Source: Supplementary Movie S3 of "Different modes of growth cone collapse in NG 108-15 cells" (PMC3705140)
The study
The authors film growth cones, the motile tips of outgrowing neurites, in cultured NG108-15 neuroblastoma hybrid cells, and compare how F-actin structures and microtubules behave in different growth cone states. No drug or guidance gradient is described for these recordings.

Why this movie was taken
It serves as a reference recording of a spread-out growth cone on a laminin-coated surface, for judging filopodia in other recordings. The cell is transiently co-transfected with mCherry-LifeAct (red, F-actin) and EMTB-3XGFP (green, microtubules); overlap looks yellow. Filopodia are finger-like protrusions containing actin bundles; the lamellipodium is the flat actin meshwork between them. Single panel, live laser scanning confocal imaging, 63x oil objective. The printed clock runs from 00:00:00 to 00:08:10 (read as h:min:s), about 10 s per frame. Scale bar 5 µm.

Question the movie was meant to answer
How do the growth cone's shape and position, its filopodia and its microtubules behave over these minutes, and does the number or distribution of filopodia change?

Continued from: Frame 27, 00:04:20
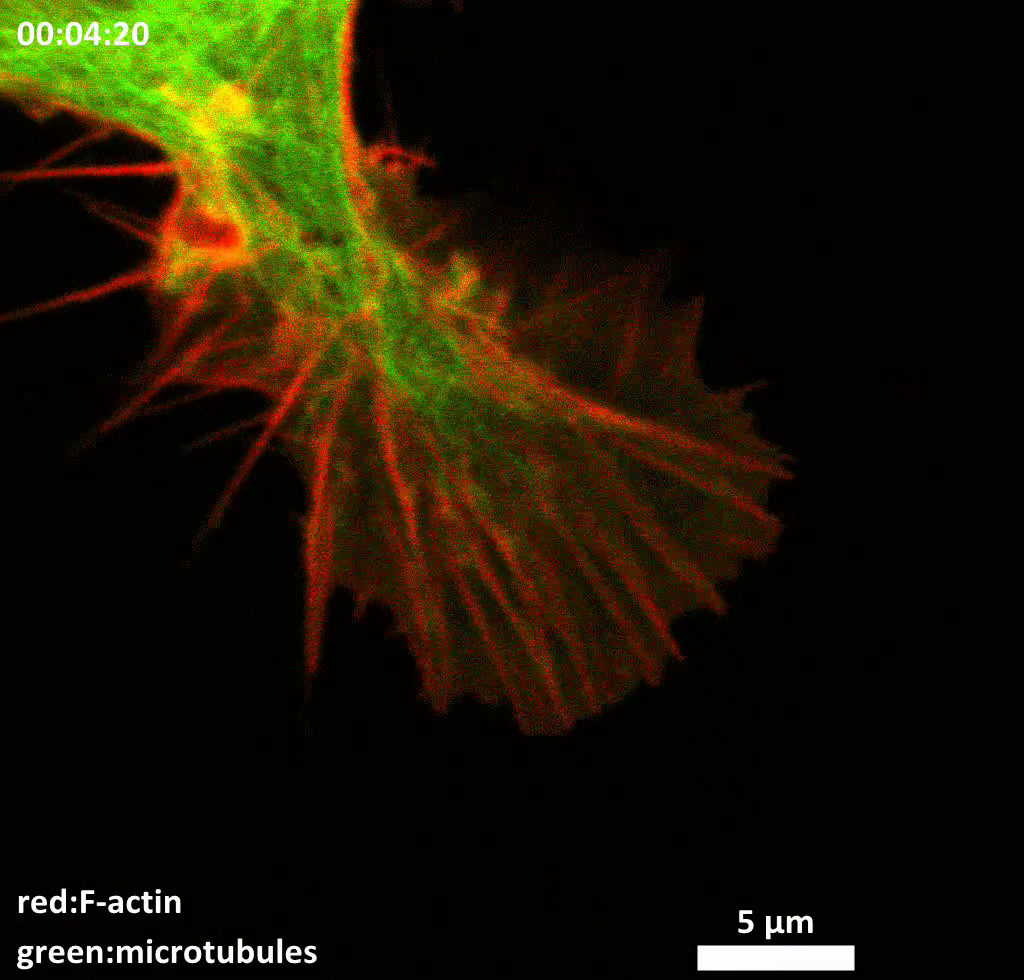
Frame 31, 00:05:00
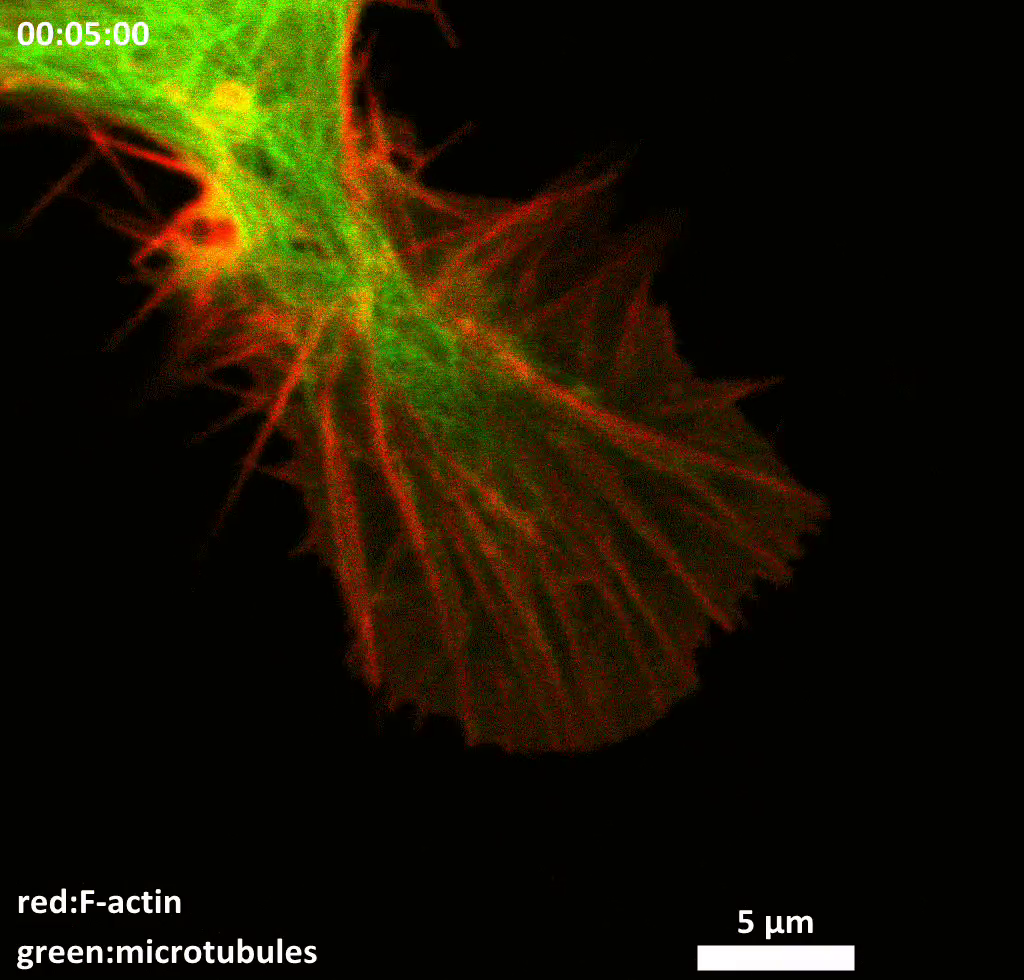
The growth cone is now spreading its distal lobe sideways toward the neck flank, burying the filopodium that bounded it, while filopodia nearer the neck withdraw. The notch beside the lobe fills by about 2–3 µm, mostly between 4:40 and 5:00. Lamellipodium thus passes the long distal filopodium on both sides as it swings about 2 µm toward the tip, leaving it an internal rib with only small new spikes along the fresh margin. Nearer the neck, several long filopodia lose free length, one by about 3–4 µm, probably as actin assembly falls behind rearward flow, although tilting out of focus may contribute.

The lobe gains about 1 µm along its front and at its far corner, and its front turns almost toothless. Beside the neurite, the far sheet regains long, sharp ribs by 4:40, so its earlier fading was probably partly lifting from focus. At its base, the folded spot carrying both markers opens into a branch by 4:40 and disperses by 5:00, so it was not a lasting tangle.

EMTB reaches perhaps 1 µm deeper into the fan as a looped mesh, and a few small spots carrying both markers come and go among the ribs, still well behind the edge.

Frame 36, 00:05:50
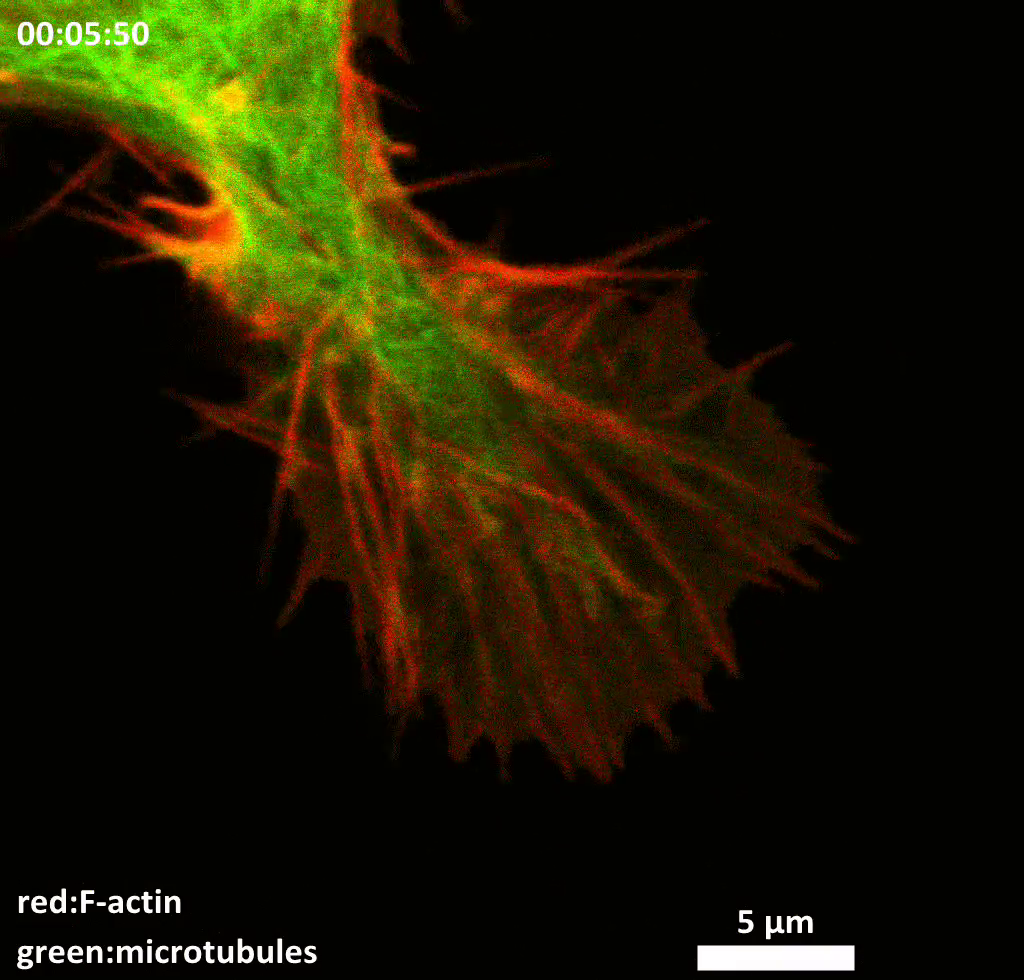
The growth cone is withdrawing the sheet on its far flank while its tip changes from veil-led to bundle-led protrusion. On the far flank, lamellipodium pulls back by about 3–5 µm, mostly between 5:10 and 5:40. Separate ribs swing about 2 µm distally and gather into one thick bundle, which is left along a concave, probably tensed margin. Meanwhile, bundle tips at the distal and far corners advance up to about 1 µm but the veil between them moves little, so the nearly smooth front becomes a row of short teeth from 5:20 on, each in line with a rib. The veil probably lags behind the bundle tips, as at 3:10, so filopodia emerge without necessarily being newly made.

Free tips at the front rise from about 2 to 7. Neck-flank ribs converge and several short filopodia there withdraw, so free filopodia shift toward the tip.

A strand carrying both markers appears abruptly in mid-fan at 5:10, curves, then frays into a loose mesh. Its tip stays roughly in place, 2–3 µm from the nearest margin. It may be a bent actin bundle with a microtubule, or one entering focus, but it marks EMTB's farthest clear reach recently.

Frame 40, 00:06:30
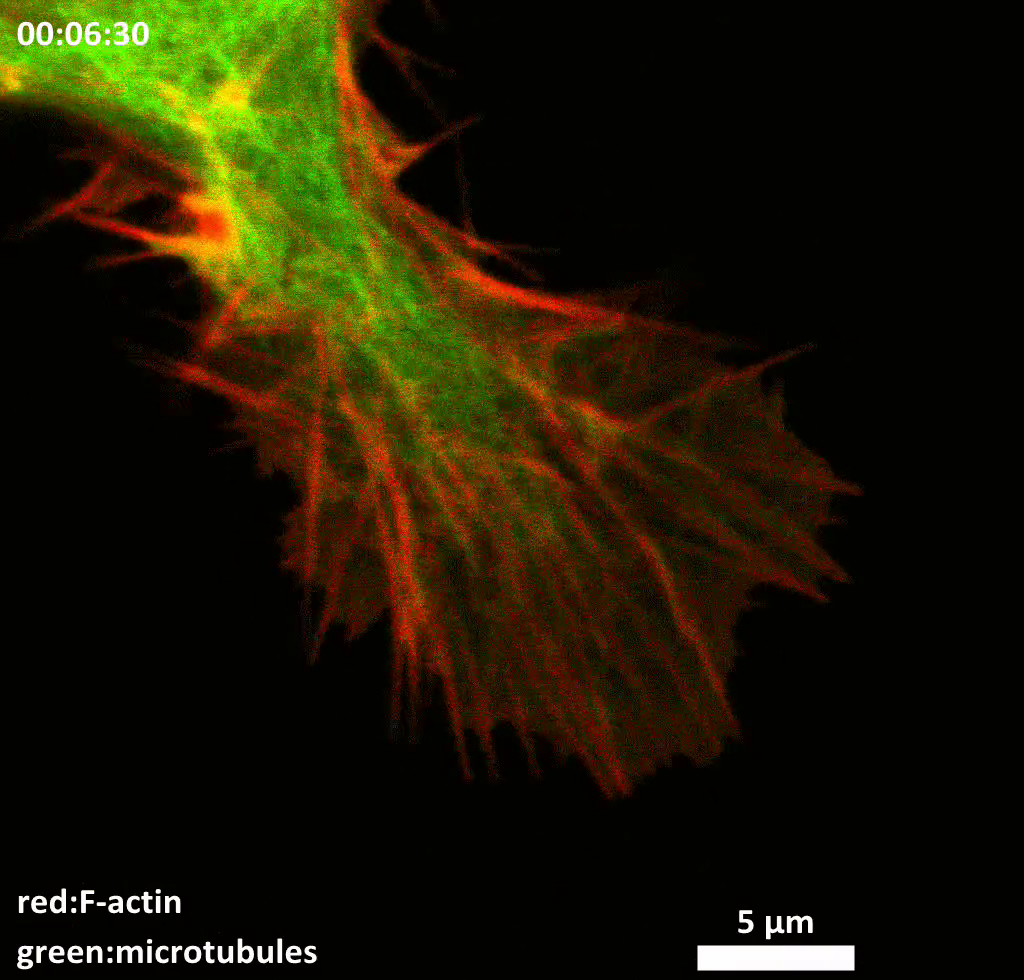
The growth cone is turning its front into two different edges: its far half advances with lamellipodium, while its near half becomes filopodial. Near the far corner, the distal veil and the rib bounding it gain about 1.5–2 µm. Toward the neck flank, veil falls back as bundle tips extend up to about 1 µm, leaving some of the longest free filopodia at the front so far. Here filopodia gain length by growth as well as exposure.

Farther up the neck flank, veil refills by roughly 1 µm and embeds filopodia, while the neighbouring ribs merge into a thicker bundle by 6:10, supporting zippering. On the far flank, the marginal bundle tilts distally and veil beside it recedes. A neurite filopodium sweeps the same way, and the hooked spike there straightens and lengthens about 2 µm.

The mid-fan strand carrying both markers fades from 6:10, leaving straight actin ribs. That EMTB excursion therefore disassembled, was cleared rearward or left focus. The far corner advanced without distinct EMTB reaching it, so sustained protrusion still appears actin-led.

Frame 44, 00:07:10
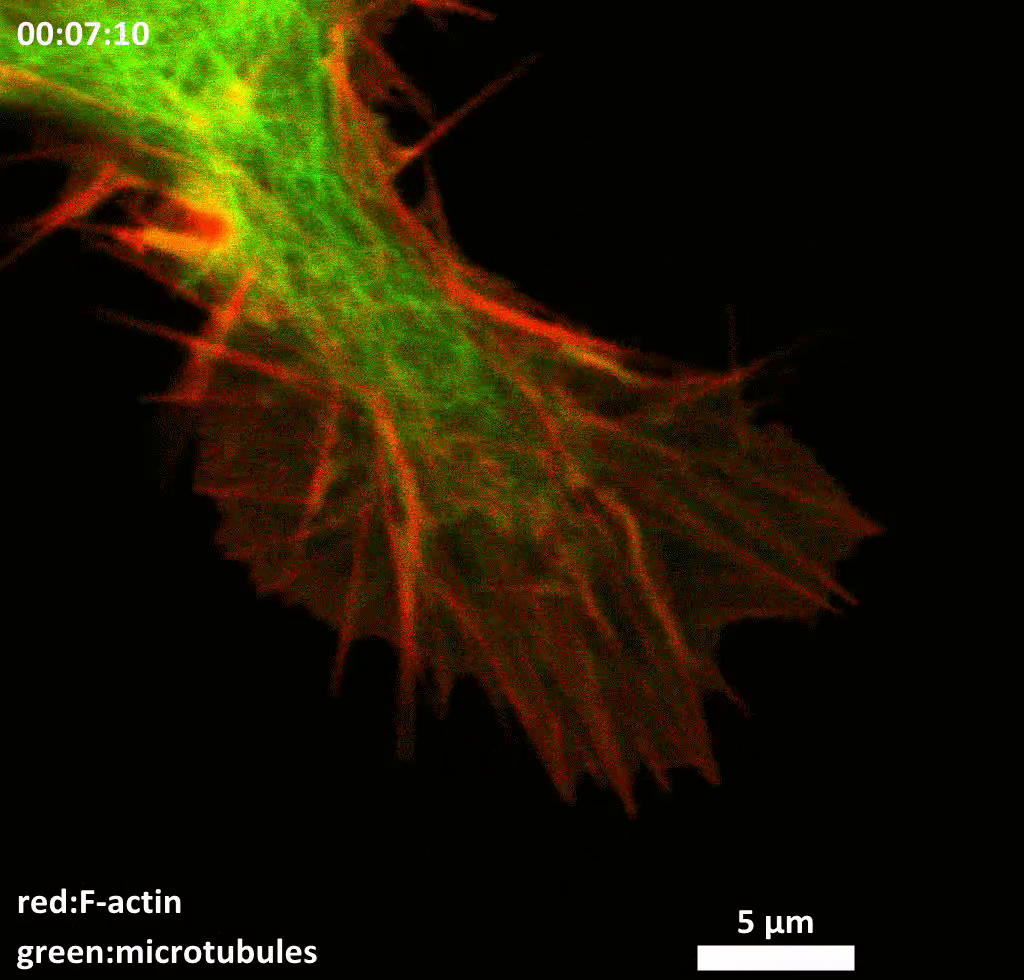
The growth cone is moving its protrusion to the neck flank, where lamellipodium spreads steadily outward by about 2–3 µm. It passes the tips of existing ribs and leaves one stranded inside the fan, so branched actin assembly probably drives this sheet without bundles guiding it. The filopodial front beside it proved short-lived: most of its free tips withdraw or are swept into neighbouring ribs, leaving one or two long ones. The notch between lobe and far corner deepens, although both tips still gain roughly 0.5–1 µm. Near the neurite, one spike lengthens by 2–3 µm as its distal neighbours withdraw, again redistributing filopodia.

In mid-fan, several straight ribs give way to a mesh and a transverse strand appears, probably bundles buckled by rearward flow. EMTB strands curve round at the central domain's tip without advancing. From 7:00, a short streak carrying both markers lies along the thick far-flank bundle, perhaps a microtubule aligned with it, but this concave margin is not where the cone protrudes.

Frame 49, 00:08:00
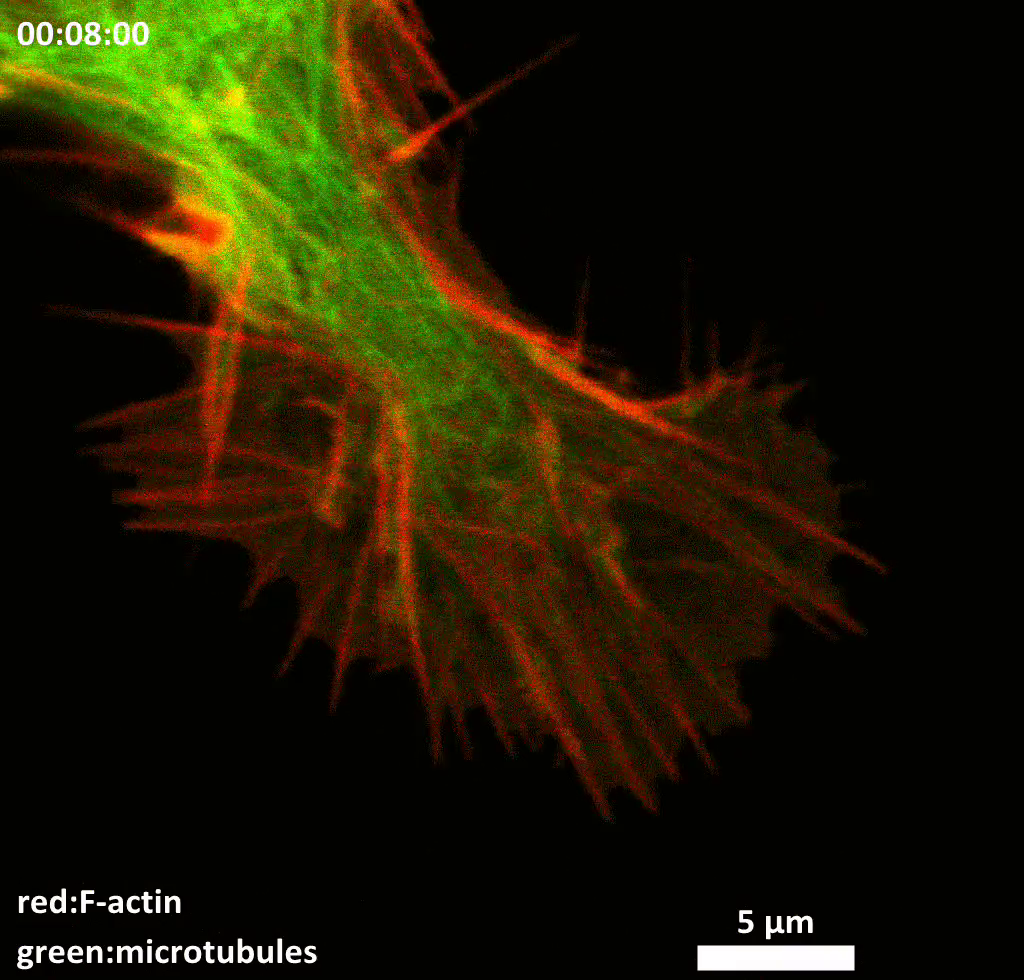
The growth cone is turning its neck-flank lamellipodium into a bundle-ribbed front while spreading its far side again. The neck-flank sheet gains another 2 µm or so, then from about 7:30 ribs cross it and end as parallel spikes by 8:00. Veil came first, so these filopodia probably formed by bundling of its filaments. The rib left stranded inside this sheet thickens, carries both markers and hooks at its inner end by 8:00. An older bundle at the sheet's base lengthens about 3 µm over it, while a thick neurite filopodium beyond disappears between 7:30 and 7:40.

The distal tip holds its ground as lamellipodium fills the notch beside it. Thin filopodia sprout on the far shoulder, where free tips rise from about 5 to 10. With the front holding its teeth, the cone now carries nearly 30 free tips, against about 17 in its first minute and a half, along a longer margin.

In mid-fan, a straight rib curls into a loop carrying both markers from 7:20, supporting buckling by rearward flow. EMTB stays central, apart from strands along proximal bundles and a thin one between distal ribs that ends some 3–4 µm short of the margin. The fan now covers about 70% more area than at the start, a net gain led by actin.

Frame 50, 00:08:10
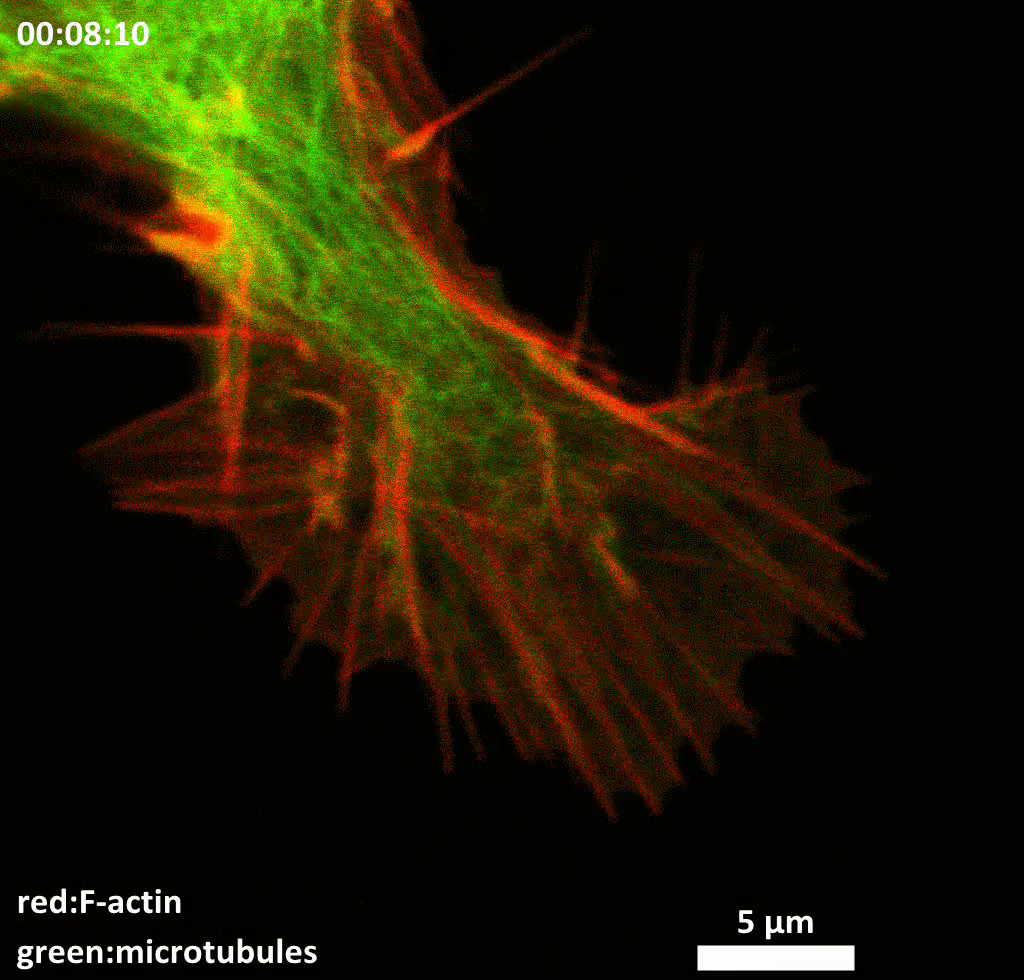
The growth cone is already consolidating its new neck-flank ribs, 10 s after they stood out as parallel spikes. The outer spikes swing toward each other by up to about 1 µm, leaving fewer, closer tips, probably by lateral zippering. The older bundle over them tilts as well and now looks split lengthwise. Just proximal, a long filopodium straightens and gains about 1 µm of free length as the veil beside it draws back. The stranded rib in this sheet keeps its inner hook and frays at its distal end, suggesting disassembly. In mid-fan, the loop carrying both markers opens into a short kinked streak, so such loops last less than a minute.

The far shoulder keeps its thin filopodia and gains up to 1 µm of toothed lamellipodium, while the distal tip barely moves. Merging trims the free tips from about 29 to 25, still more than at the start. Since the margin has also lengthened, much of that rise goes with a larger fan, and tips per length of edge are only slightly higher. A thin EMTB strand still runs between distal ribs behind the lobe, ending about 3 µm or more from the margin, so microtubules make no advance to the edge.

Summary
This growth cone expands and advances on laminin while remodelling a branched-actin veil and radial actin bundles, with its microtubules mostly behind them. Early on, the veil shifted between margins while interior bundles folded into loops (0:30–1:20). New lamellipodium beside the neck (1:40–2:40) then sprouted spikes and merged with the distal lobe by 3:40. Filopodia on the neck flank were bared (4:20), then buried or withdrawn (5:00). The far-flank sheet pulled back by 3–5 µm as its ribs gathered into one thick bundle (5:10–5:50), and a neck-flank sheet spread and became ribbed (7:10–8:00). Actin features moved rearward through the fan at about 1–2 µm/min throughout, with no clear slowing relative to the edge, and mid-fan loops recurred to the end, as flow buckling bundles would predict.

Between 0:00 and 8:10 the distal margin advanced about 5–7 µm and the far corner roughly 4–5 µm, so net protrusion averaged under 1 µm/min. The fan's area grew by about 75%, from roughly 146 to 255 µm², so the cone was not simply holding its place. EMTB strands came within about 2 µm of the distal margin (0:00–0:50, 2:20–2:30), but none led an advancing edge, which suggests actin-led protrusion.

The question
The movie answers most of it. Shape and position are clear: the cone stays a broad, attached fan that enlarges, changes outline and moves distally (compare 0:00, 4:20 and 8:10). Filopodia are redistributed clearly. They are buried, bared, swung, merged or formed anew, with free length shifting between the neck flank (4:20), the front (6:30) and the far shoulder (8:10). Free tips at least 0.5 µm long number about 17 in the first 100 s, about 18 between 3:20 and 5:00, and about 24 in the last 100 s, fluctuating between 9 and 29. The rise is at the front and far shoulder, not the neck flank. Much of it goes with a longer margin: tips per length of edge rise only slightly, from 0.19 to 0.22 per µm. Burial and focus changes keep such counts approximate. Microtubules remain concentrated in the neck and central domain, which broadens, but the front of the dense EMTB zone ends no clearly farther out than the axial bundle did at 0:00. The actin-rich zone ahead of it therefore widens from about 4 µm to about 9–11 µm. Faint single microtubules at the edge cannot be excluded.

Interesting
1. Loops carrying both markers form repeatedly (1:20, 2:40, 7:20–8:00). Rearward flow may buckle actin bundles and bend attached microtubules. In hippocampal growth cones, kinks in actin bundles contain cofilin-decorated filaments, which are more flexible (PMC9068697), so local softening could add to compression. I am confident of the loops and the flow, moderately of buckling, and unsure of attachment, since bleed-through contributes to the overlap. Single-label controls, a cofilin marker and myosin II inhibition would test this.

2. An EMTB strand between the ribs kept its tip about 2 µm behind the distal margin for nearly a minute (0:00–0:50) while neighbouring actin flowed rearward. The microtubule may slip past the flow or grow at a rate that offsets it; uncoupling from flow is a proposed route for microtubules to reach the edge (PMC6225807). I am confident of the strand, less so of its exact tip. A plus-end marker with microtubule speckles would separate these. Later, the EMTB-filled neck widened from about 3.6 to 4.5 µm beside the concave far flank, perhaps early consolidation into neurite shaft.

3. A compact actin-rich spot on the neck flank forms where crossing filopodia and veil close off a small gap (about 3:10), fills by 4:20 and persists to 8:10 while the edge around it turns over. It may be a ruffle, an adhesion or a filopodial root. I am confident it forms and persists, and unsure of its identity. Z-stacks with paxillin or a membrane dye and photobleaching recovery would distinguish these.

